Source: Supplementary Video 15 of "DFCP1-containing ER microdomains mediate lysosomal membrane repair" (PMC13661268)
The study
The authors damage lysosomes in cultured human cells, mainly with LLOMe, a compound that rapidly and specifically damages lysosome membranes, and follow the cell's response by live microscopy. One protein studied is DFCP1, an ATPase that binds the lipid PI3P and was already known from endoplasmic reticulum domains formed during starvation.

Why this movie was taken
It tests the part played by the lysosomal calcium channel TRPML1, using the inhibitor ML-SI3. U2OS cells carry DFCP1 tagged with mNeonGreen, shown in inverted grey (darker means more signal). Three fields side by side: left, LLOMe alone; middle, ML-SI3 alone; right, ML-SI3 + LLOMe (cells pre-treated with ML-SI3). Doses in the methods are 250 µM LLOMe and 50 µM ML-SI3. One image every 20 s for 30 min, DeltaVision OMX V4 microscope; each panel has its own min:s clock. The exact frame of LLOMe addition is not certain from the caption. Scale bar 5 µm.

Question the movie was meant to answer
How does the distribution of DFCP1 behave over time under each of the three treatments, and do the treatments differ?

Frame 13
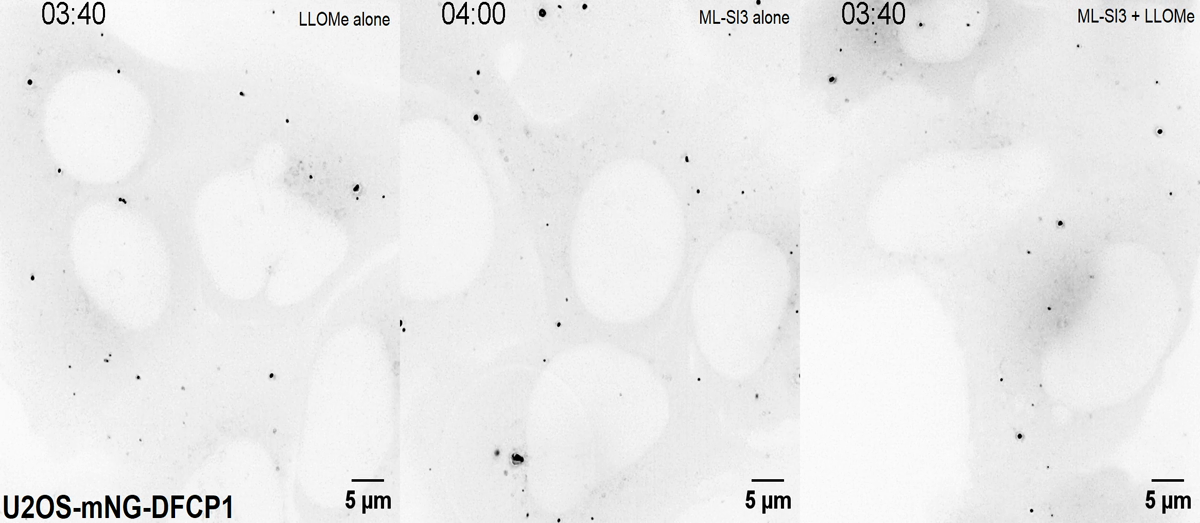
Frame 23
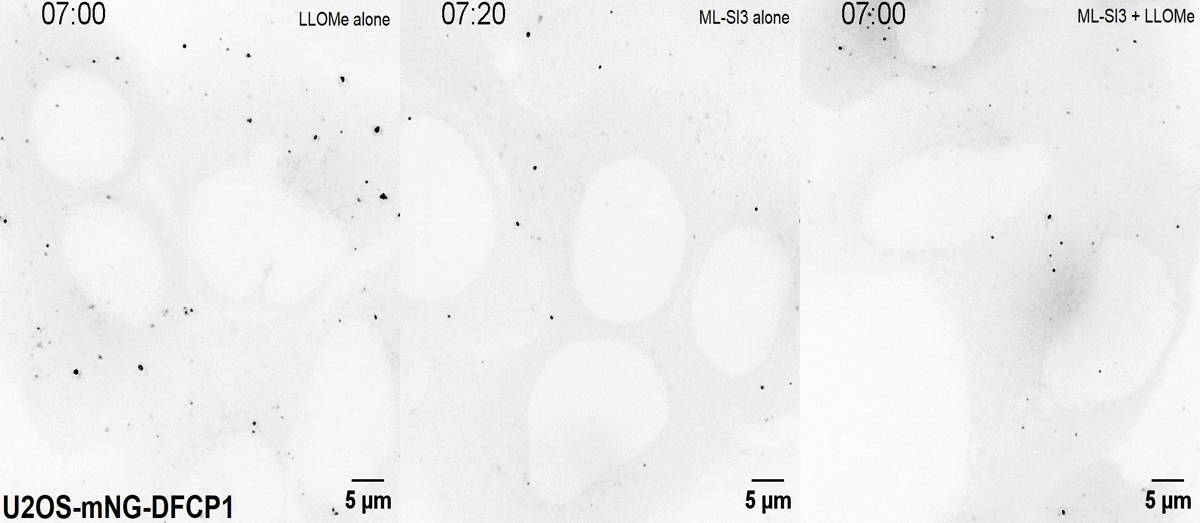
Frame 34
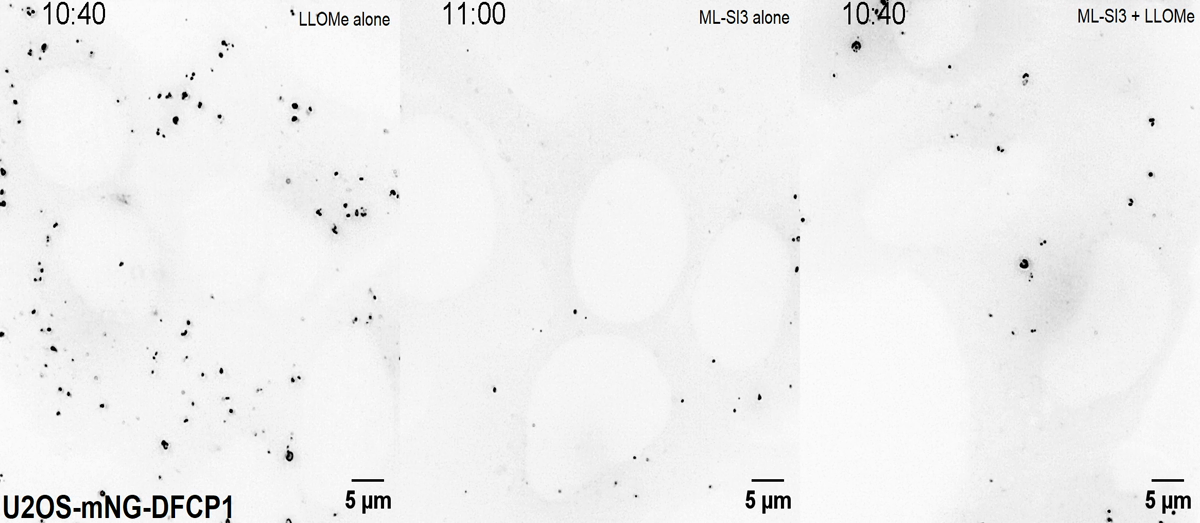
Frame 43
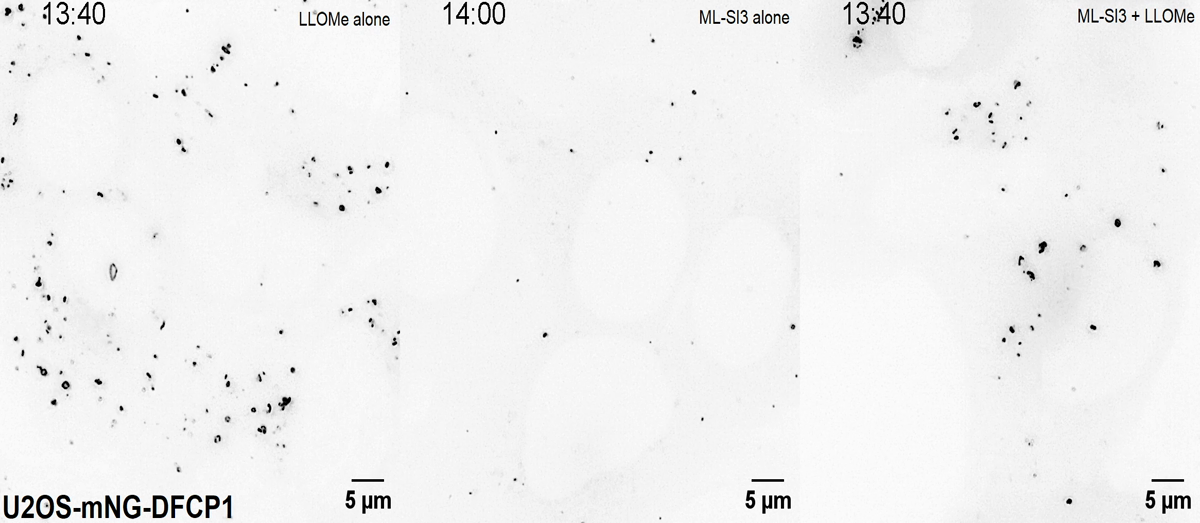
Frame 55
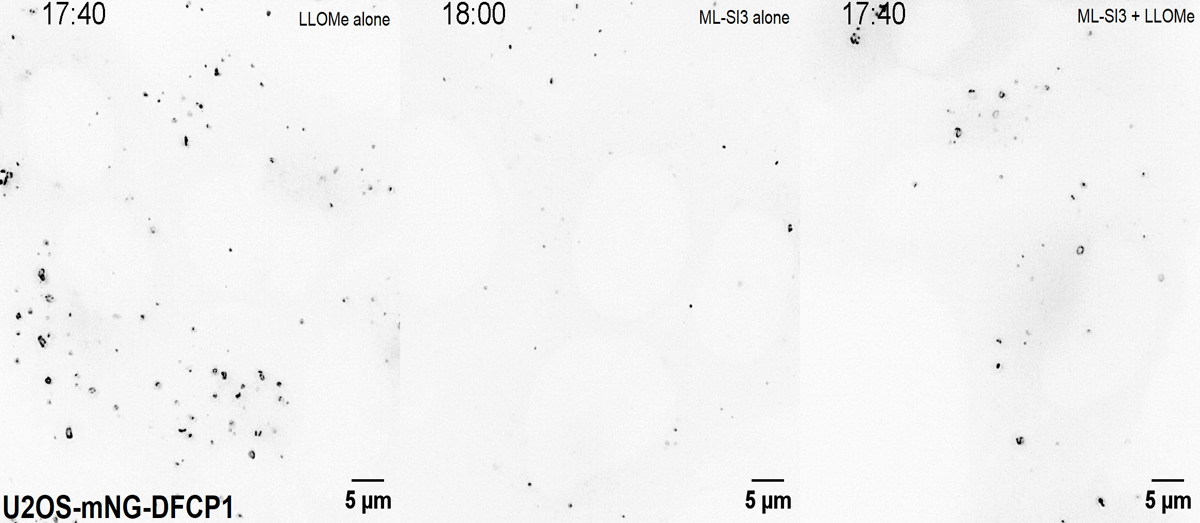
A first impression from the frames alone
Two spatial waves: an early, lasting peripheral wave and a later, brief perinuclear pulse, with the perinuclear pulse better preserved under TRPML1 block. Seen: with LLOMe alone, peripheral puncta appear first and persist beyond 20:00. The tight group beside the lobed nucleus becomes strong only around 13:20-15:40 and is mostly faint by 16:40. In pre-treated cells the upper perinuclear cluster is strongest at almost the same time (13:20-15:40), while a dense peripheral population never forms. Inference: peripheral and perinuclear lysosomes may use different routes to PI3P, with TRPML1 calcium mattering most for the early peripheral one. This would make part of the apparent delay a change in which lysosomes respond. The fields differ in cell layout, so this remains tentative.

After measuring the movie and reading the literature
DFCP1 dots: no clear perinuclear second wave
After lysosome damage, DFCP1 dots near the nucleus and further out rise and fade over much the same minutes, so the two proposed waves are not supported; in the single TRPML1-blocked field the outer dots are unusually sparse, but without a lysosome marker the cause is unknown.

Two tests the claim needs cannot be run: normalisation to lysosome density (no LAMP1) and repetition under ML-SI3 (one field). What follows is about where and when DFCP1 dots are seen, not about calcium or PI3P routes, which are untested.

When LLOMe damages lysosomes, DFCP1 gathers as dots and small rings. The first reader saw an early, lasting peripheral wave and a late, brief perinuclear pulse. Part is there: the group beside the lobed nucleus peaks at 14.7 min and halves by about 16, while dots below the nuclei last to 19-21 min. But the group is not late. It is half-risen at 9.7 min, before the region below (10.3). Its dots are dark at frames 34-36, dim, then return. Nor is a short life special to it: upper and right-lower cytoplasm fade at 15-17 min. The 'peripheral' box holds material beside other nuclei, and its signal lies 6.5 um from a nucleus against 5.5 for the 'perinuclear' box.

Across 110 sites, distance predicts neither onset, midpoint nor end. Pooling 564 sites in six fields, onset is flat (rho -0.04, p 0.33), although an implanted delay of one minute is detected.

Some results go against me. With 8 um sites, near sites start slightly later (rho -0.15, p 0.026, uncorrected; none of six fields reversed). The outermost shell halves later than the innermost in five of six fields, though than the 2-5 um shell in only three. A small radial trend is possible; it is not two waves.

In ML-SI3 + LLOMe the whole response is later and smaller. There the outer dots really are sparse: outer over inner density is 0.19, outside the 0.60-2.27 of all six comparison fields. That is one field of one. Fewer outer lysosomes, by chance or because TRPML1 block moves them, would look the same; TRPML1 is linked to lysosome clustering.

The source paper reports the overall ML-SI3 effect from more than 14 videos per condition; I found no positional analysis in the passages read or supplements. Fig. 4d,e could not be opened. The nearest opened paper ties TRPML1 to DFCP1 puncta through VPS34.

I commit to local and cell-to-cell variation as the cause of the apparent waves (about 75%). Stronger TRPML1 dependence at outer lysosomes remains open, about 12-15%.

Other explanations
1. Separate peripheral (TRPML1-dependent) and perinuclear routes giving two waves: about 0.05. For: weak 8 um onset trend; outer deficit in ML-SI3. Against: no onset difference in the main field or pooled 4 um sites. No test of route or calcium exists here.
2. TRPML1 block acts more strongly at outer lysosomes, without two waves: about 0.15. For: outer/inner 0.19 against 0.60-2.27 in 6 fields. Against: 1 field, no lysosome marker.
3. Fewer outer lysosomes in the pre-treated field, by layout or ML-SI3-induced repositioning: about 0.75 for the ML-SI3 pattern. Not testable; DFCP1 dots existed there before LLOMe (2.3 per 1000 px), but these need not be lysosomal.
4. A small general trend (near sites slightly later, outer sites slightly longer): about 0.3, compatible with the best explanation. Evidence is weak and depends on site size. It could also come from out-of-focus lysosomes over and under the nucleus.
5. Display artefact: unlikely. Title-card frame replaced, smooth fading, results hold at thresholds 40-100. Saturation precludes intensity claims. Local focus drift at the lobed group was not tested.

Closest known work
Nearest opened: PMC6904751 (passages): TRPML1 activation raises DFCP1 puncta through CaMKKb/ULK1/VPS34, and ML-SI3 lowers WIPI2 puncta in starvation. Same channel-to-PI3P link; no LLOMe or radial comparison in passages read.
PMC13661268 (source, opened): same cells and drug, overall ML-SI3 effect; no positional analysis found.
PMC11698090 (opened): individual lysosomes follow different pH courses after LLOMe; supports heterogeneity, but a pH readout.
PMC9670204 (passages; abstract): JIP4-TRPML1-ALG2 drives lysosome clustering under acrolein; LLOMe only as damage control. Makes repositioning by TRPML1 block plausible.
PMC12864862 (abstract only): perinuclear lysosomes more acidic, less mobile.
PMC9618077 and PMC4792074 could not be opened and are not evidence.
Left as new: only the sparse outer response in one ML-SI3 + LLOMe field, cause unknown.

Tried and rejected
First spot script gave no output. Automatic scale-bar reading failed for Video 10, so scales were set by hand (0.156 um/px main, 0.08 Video 10, 0.10 others; approximate). Nuclei are hand-fitted ellipses, not drift corrected; the nearest nucleus may belong to a neighbouring cell. Neighbouring sites are not independent, and onset (10% of cumulative signal) is sensitive to site size, so p values are descriptive and uncorrected. In a check the Video 24 left control was weak (rho -0.20). A check and 31 shell densities included cell-free area; the cell-masked values of checks replace them. My first report overstated the lack of repetition and treated the ML-SI3 contrast as ordinary variation; a check made me narrow both. Video 16 not quantified because of bright pre-existing puncta.

